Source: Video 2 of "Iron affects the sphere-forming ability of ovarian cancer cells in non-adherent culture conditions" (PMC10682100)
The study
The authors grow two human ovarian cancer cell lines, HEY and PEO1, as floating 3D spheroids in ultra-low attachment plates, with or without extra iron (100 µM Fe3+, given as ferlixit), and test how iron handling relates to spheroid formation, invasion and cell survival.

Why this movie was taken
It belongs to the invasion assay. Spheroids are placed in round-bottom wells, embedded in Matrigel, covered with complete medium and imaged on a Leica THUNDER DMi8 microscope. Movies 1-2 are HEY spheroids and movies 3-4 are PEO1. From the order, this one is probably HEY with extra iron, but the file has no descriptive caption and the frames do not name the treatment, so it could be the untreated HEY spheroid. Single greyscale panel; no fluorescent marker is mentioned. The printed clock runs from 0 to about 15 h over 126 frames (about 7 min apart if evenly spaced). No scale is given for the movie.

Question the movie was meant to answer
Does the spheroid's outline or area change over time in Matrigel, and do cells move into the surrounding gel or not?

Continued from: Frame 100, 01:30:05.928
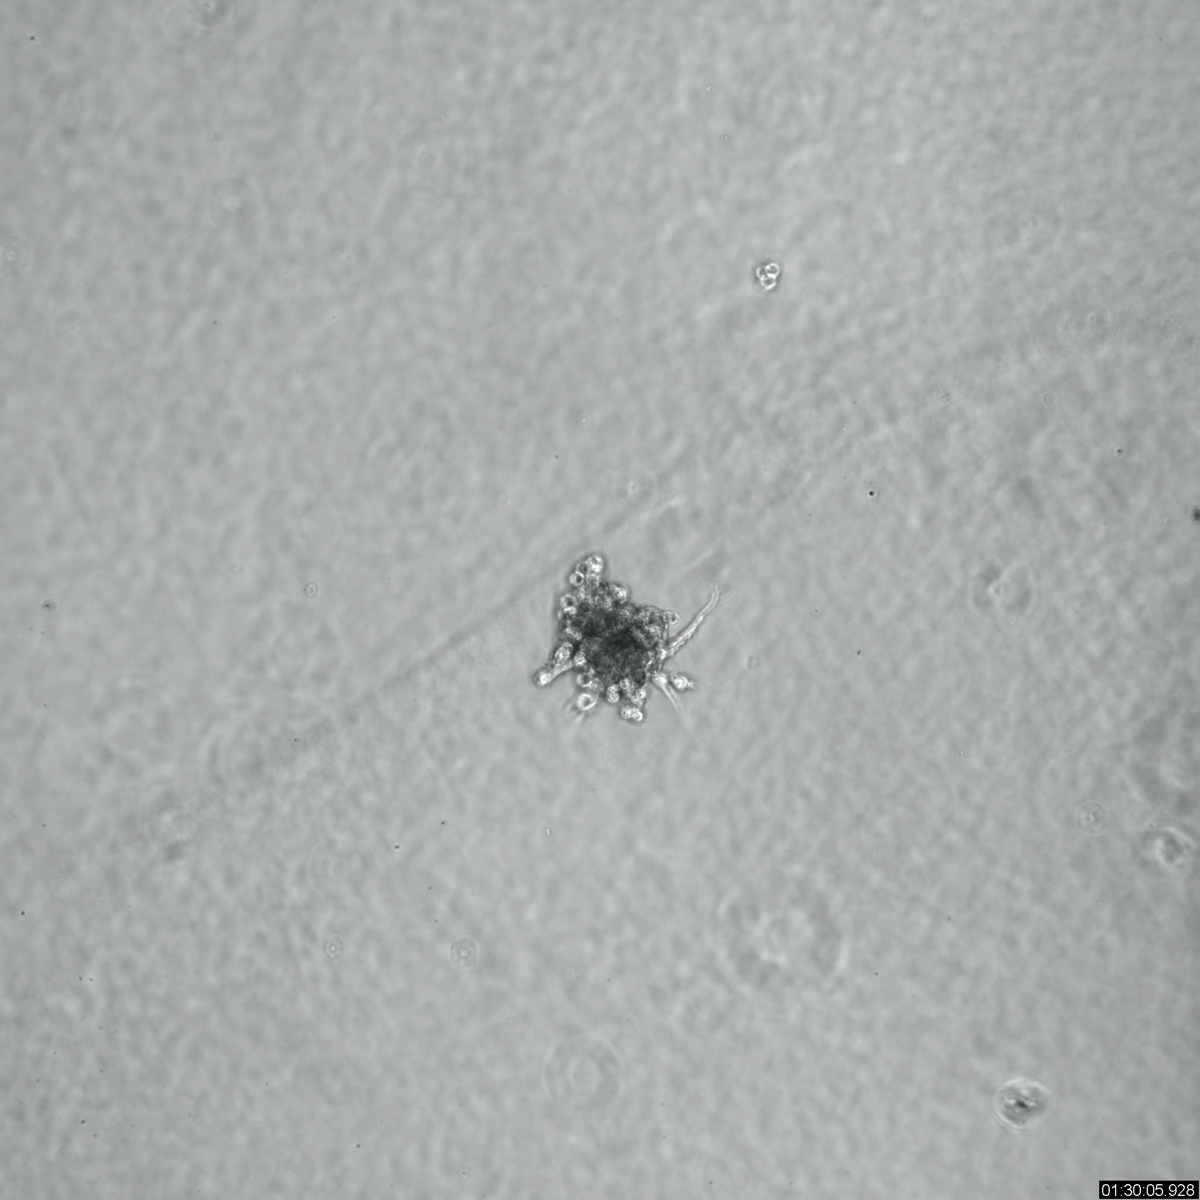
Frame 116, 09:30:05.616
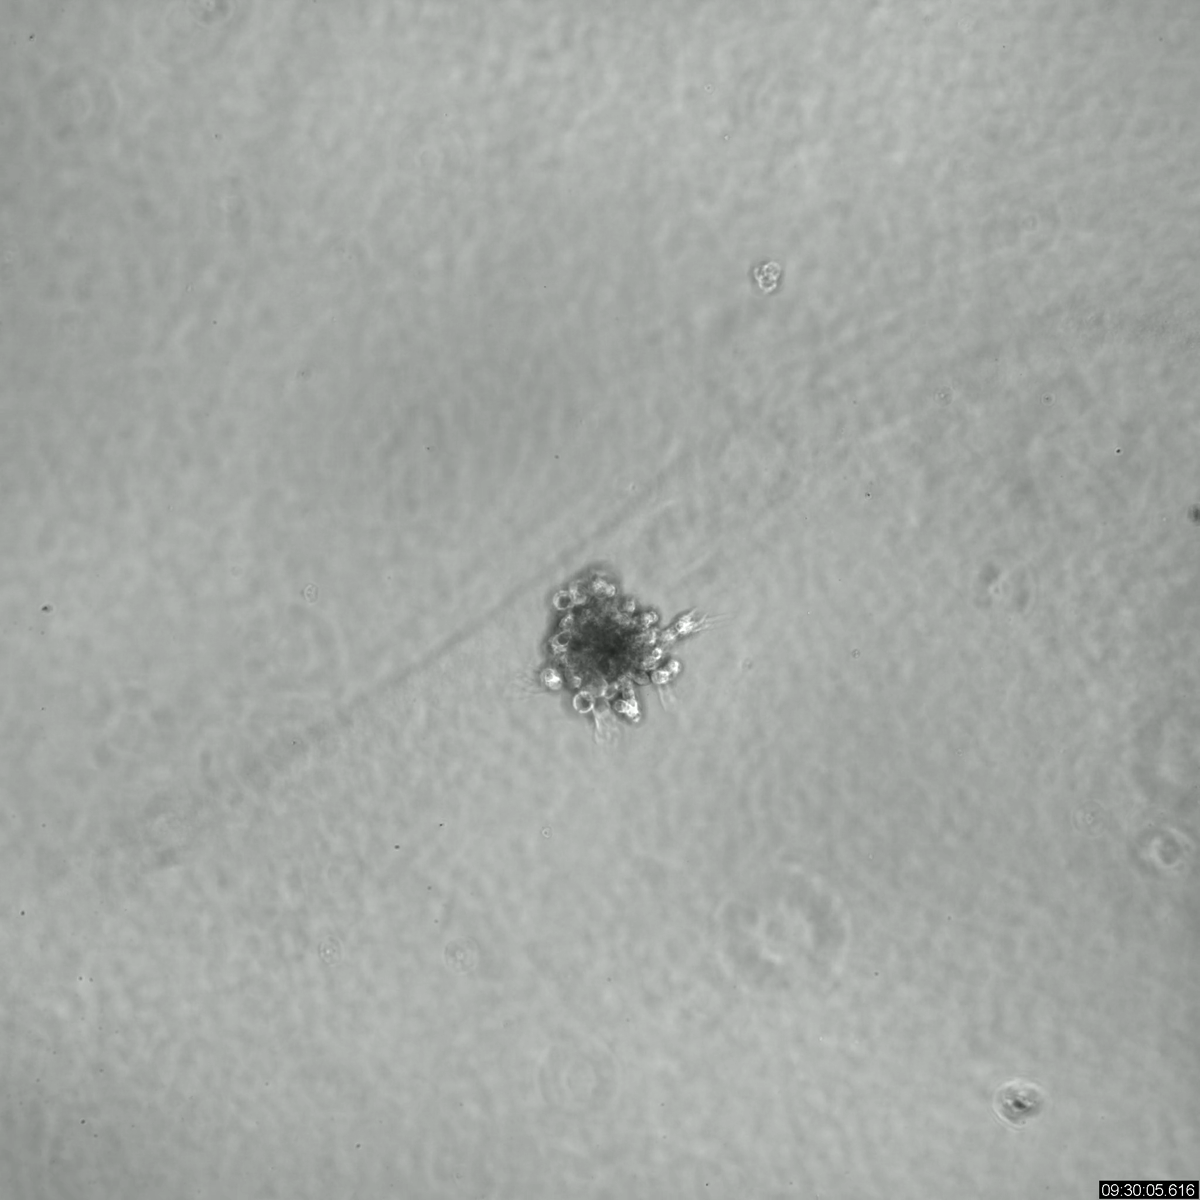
The HEY cluster is pulling most of its invasion fronts back and rounding up again, yet its footprint stays about the same. Between 49.5 and 57.5 h the short column at one end sinks into the rim. Across from the lead cell, the long-necked cell shortens into a bright, round body close to the core, and fine fibres are visible outside it from about 52.5 h, a full fan by 55 to 56 h. These are probably retraction fibres, still stuck to the Matrigel after actomyosin tension and cell-cell adhesion drew the body back. The tapered cell beside the former leader also withdrew and rounded up by 53 h.

The lead cell's tip fork lengthens by 50.5 h and splits further, then its long spindle shortens step by step. It now has a compact body with several fine front processes and a second rounded body behind it, still linked to the core. The body loading described at 49.5 h therefore did not carry the cell forward.

Many rim cells look rounded, some ring-like. Stress or early death is possible, but focus and lighting have changed and no death marker is present. At the rim beyond the old lobe, a pale, split process extended at 53 to 54 h, shortened by 54.5 h and is lengthening again, so probing continues. No cell has clearly detached.

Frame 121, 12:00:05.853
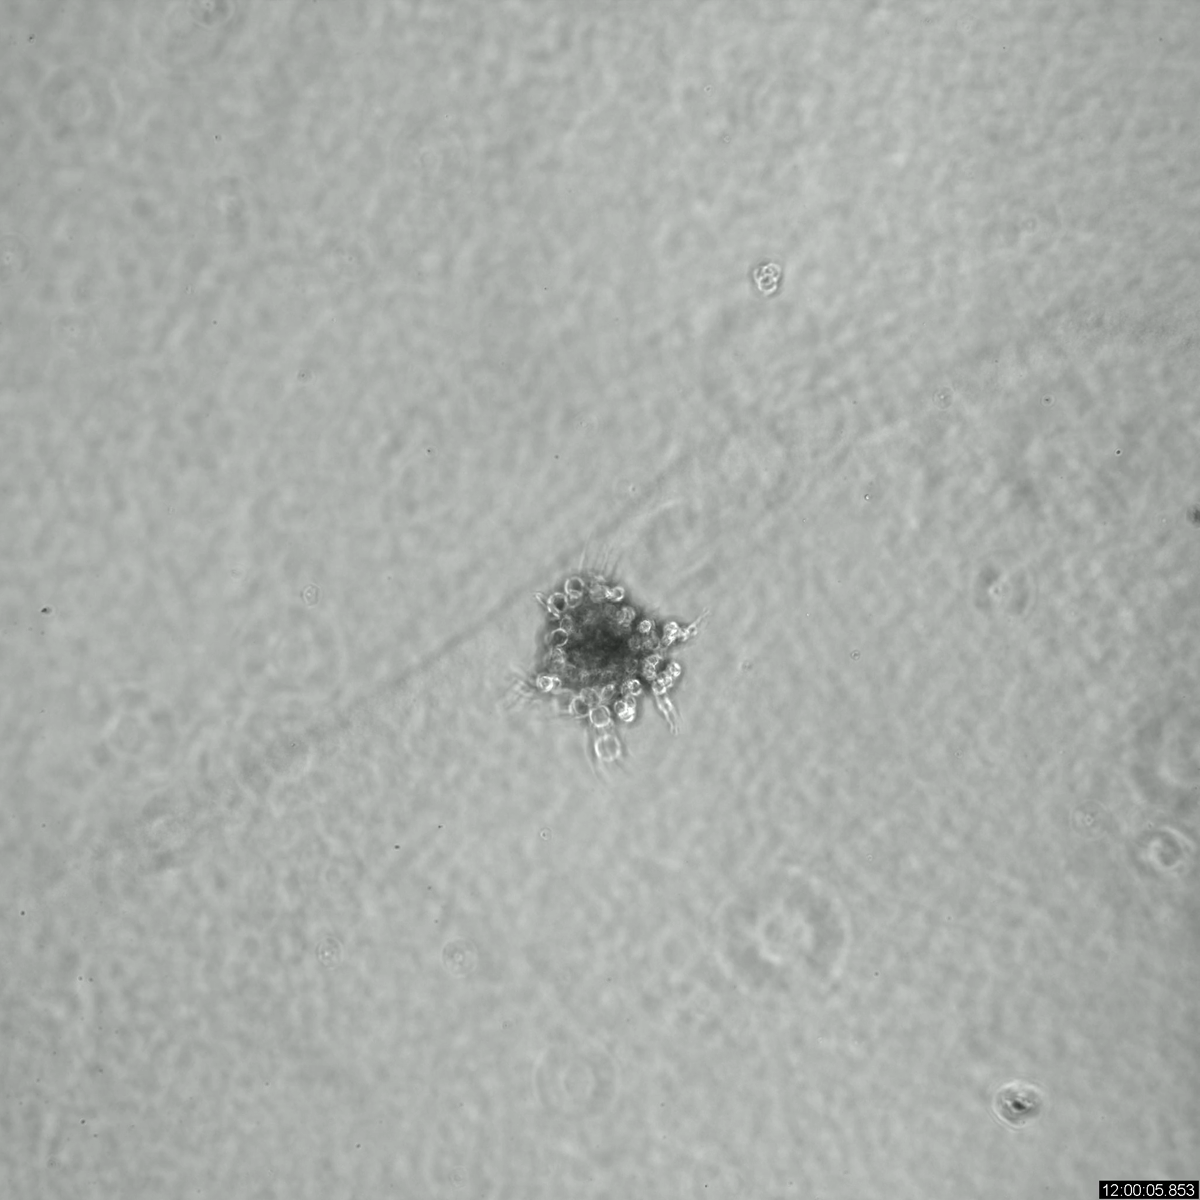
The HEY cluster has switched from retreat back to invasion, with a new cell moving out along the split process at the rim. That process lengthened into near-parallel strands by 58 h. Two rounded bodies stood in file at its base by 59 h, and by 60 h the front one, large and ring-like, lies between the strands more than a cell width beyond the rim, with the second still behind it. The front probably gripped first through integrins, then actomyosin squeezed the body forward; a division producing the pair is possible but unseen. Ring-like shape is therefore not, by itself, a sign of death.

The former lead cell has lost most of its fine front processes and sits closer to the core, while its neighbour's faint process had become a long strand by 59 h. Fine spikes appear from about 58 to 58.5 h on the flank where the opposite strand had been withdrawn. The fan across the cluster has coarsened after its cell briefly stretched outward, so retraction fibres alone no longer explain it; renewed protrusion is likely. No cell has clearly detached.

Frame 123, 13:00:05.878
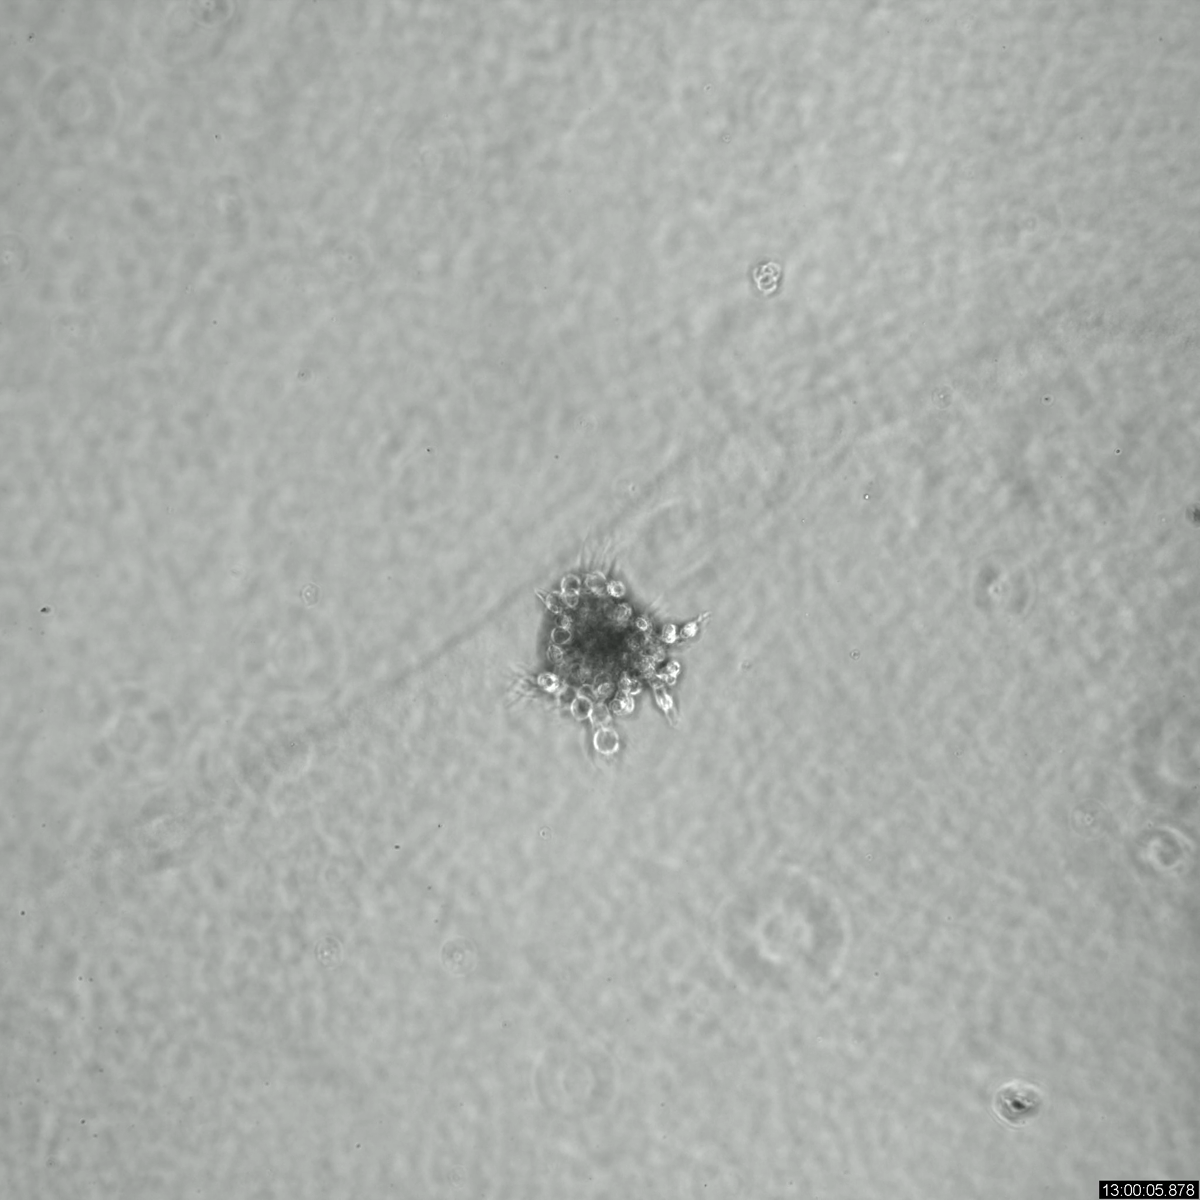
The HEY cluster's newest lead cell has lost its grip or paused to round up, while two neighbouring tracks load cytoplasm outward. Over this hour the large ring-like body has hardly moved, slipping back by at most a third of a cell width. The parallel strands beside it were still visible at 60.5 h but are mostly gone by 61 h, leaving a smooth sphere. The cell behind it now tapers toward it, so tension probably passes between them. Mitotic rounding is possible, but no division is seen, and focus may hide remaining strands.

On one neighbouring track, the small bead on the former lead cell's process has filled into a bright, compact body at about the same place, so cytoplasm probably flowed into it rather than a cell travelling outward. It has a short forked front and a narrow gap behind it; a thin or out-of-focus link may remain. On the next, the long strand has shortened and now holds a spindle-shaped body, consistent with actomyosin drawing cytoplasm toward gripped matrix.

Spikes on the flank where the old strand was withdrawn are longer and more numerous, and the opposite fan persists. No detachment is certain.

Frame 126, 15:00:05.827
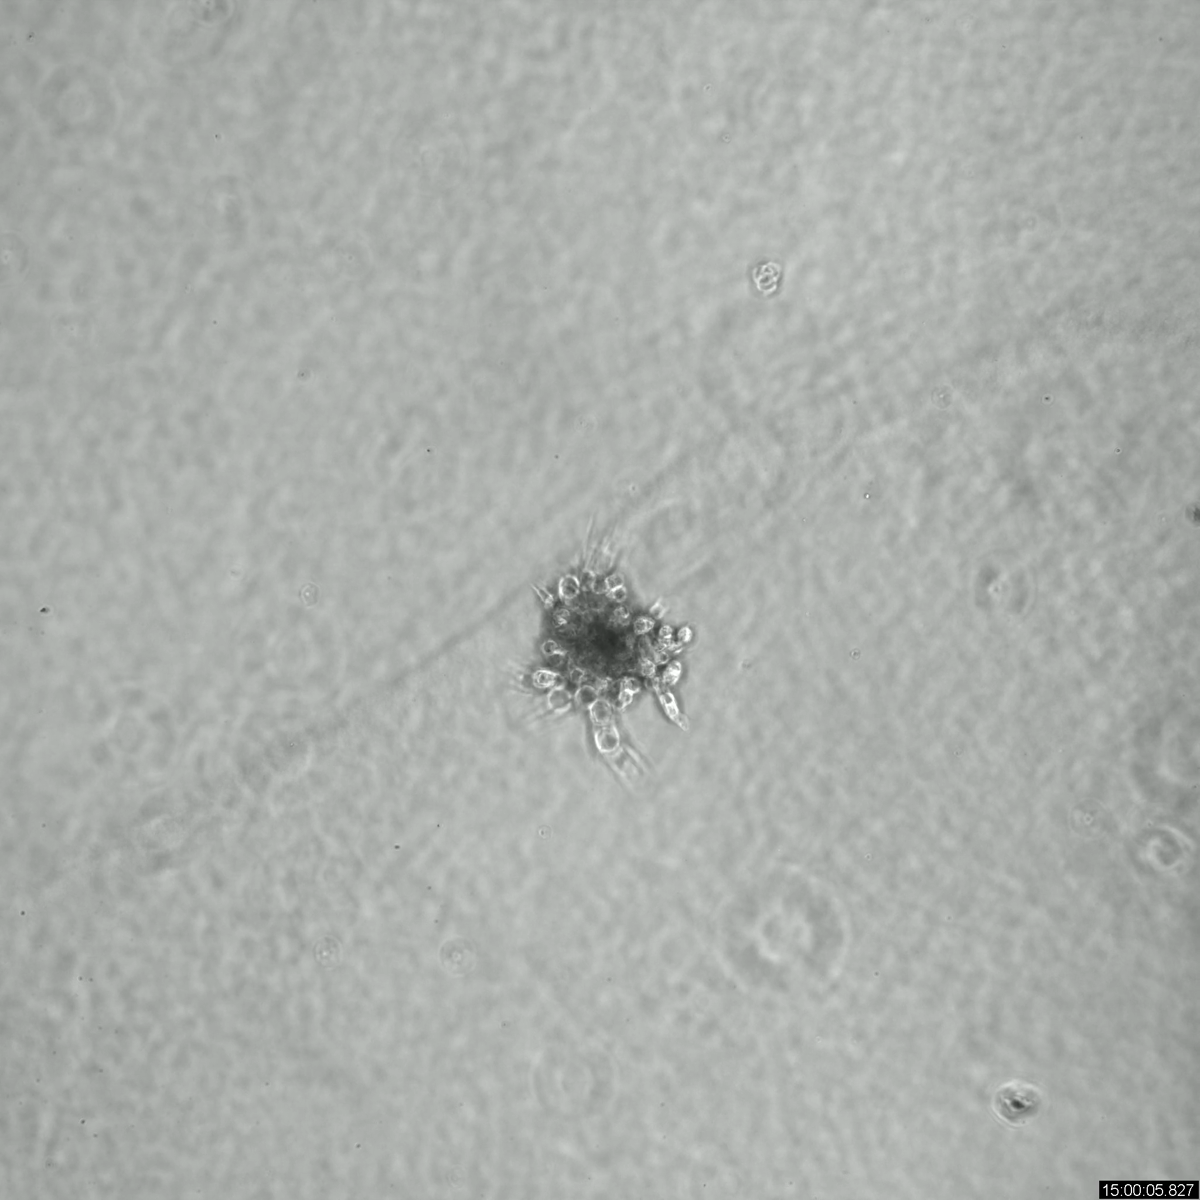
The HEY cluster's newest lead cell has re-armed its front: it paused rather than failed. It stayed a smooth sphere at 61.5 h, showed fine front spikes by 62 h, and by 63 h carries long, near-parallel strands angled sideways, with its body elongated behind them and a rounded follower pressed in file. No division was seen, so mitotic rounding is now less likely; renewed actin protrusion and integrin grip fit better.

The compact body on one neighbouring track lost its forked front by 61.5 h and has since stayed almost in place beside its partner, with a thin strand still running back toward the rim. The spindle on the next track lengthened and advanced slightly. Flank spikes are longer and brighter, and by the old fan a rounded cell now bulges out among fine strands.

At the recording's end, after about 63 h, the projected footprint is about three times that at the start. Cells have entered the Matrigel mainly as attached leaders and followers that advance and retreat; the dense core persists and no detachment is certain. This movie alone cannot show iron's contribution.

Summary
Loosely joined HEY cells first drew together into a rounder cluster, then began to invade the Matrigel while remaining a group. The printed clock wraps at midnight, so the recording lasts about 63 h. By 8 h the elongated cluster had shortened by about a sixth and widened by more than a third, probably through cadherin adhesion and actomyosin tension, without shrinking in projected area. Rim cells sent out thin processes from the first hour, and near 19 h one cell body probably advanced, but it had merged back with the rim by 21 h. By 31 h several cell bodies were stretched or stood beyond the rim. At 39–43 h one leader moved outward, then stalled and drew back by 47.5 h. A neighbouring track took the lead, and most fronts retracted by 57.5 h. New leaders advanced from 58 h, and one paused, rounded and re-extended its front by 63 h. The balance between integrin grip and cell-cell tension probably drives these reversals. Neither force was measured.

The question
The outline clearly changes: elongated at 0 h, rounder and lobed by 8–13 h, and ringed with processes and outlying cells at 31, 47.5 and 63 h. The projected footprint rises about 1.3-fold by 23 h, 1.8-fold by 31 h, 2.3-fold by 49.5 h and 3-fold by 63 h, and is nearly flat during the retreat between 49.5 and 57.5 h. Focus shifts add uncertainty, and growth, spreading and loosening cannot be separated. Cells do enter the gel, as attached leaders, often with a second body behind; no full detachment is certain.

The study's other HEY spheroid movie covers the same hours. It starts about 2.5 times larger in image area, extends processes all round by 16 h, and its footprint grows more than 11-fold. This spheroid therefore invades far less. If this is the iron-treated one, that would fit reduced invasion with iron, but neither treatment is named, starting sizes differ, and there is one spheroid of each.

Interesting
First, invasion is reversible: leaders advance, retract and give way to neighbours, and even the long Y-shaped process was lost by 27 h before a new one grew. Tethers to the core may pull back cells whose grip fails. The cycling is clear; its cause is a guess. Blocking β1 integrin, E- or N-cadherin, or myosin II (blebbistatin) while tracking leaders would test it. Matrix digestion may matter little here, since HEY cells crossed Matrigel with metalloproteases blocked (PMC2519089).

Second, bodies often sit in file, but not for one reason. The pair at 47.5 h merged into a single body by 49 h, so it was probably one cell. The pair at 59–63 h stayed separate and could be leader and follower or daughters. The best division candidate is elsewhere: a cell rounded from about 40.5 h became two-lobed at 43.5 h and stayed so for hours. Nuclear H2B and mosaic cell labels would separate these.

Third, late rim cells look rounded and ring-like around a dark core. In flat, serum-free culture, 100 µM ferlixit left about 50% of HEY cells dead after 24 h and over 97% after 48 h, with ballooning but no measured rise in lipid peroxidation (PMC9008715). Here cells still extend processes at 63 h, including one that had been ring-like, so mass death is not visible. Either this spheroid had no added iron, or 3D growth, serum or the gel protected it. Bright, rounded cells also appear in the other HEY movie, so they do not identify the treatment. Z-stacks with propidium iodide, C11-BODIPY and phospho-histone H3, with ferrostatin-1 or an iron chelator, would test it.

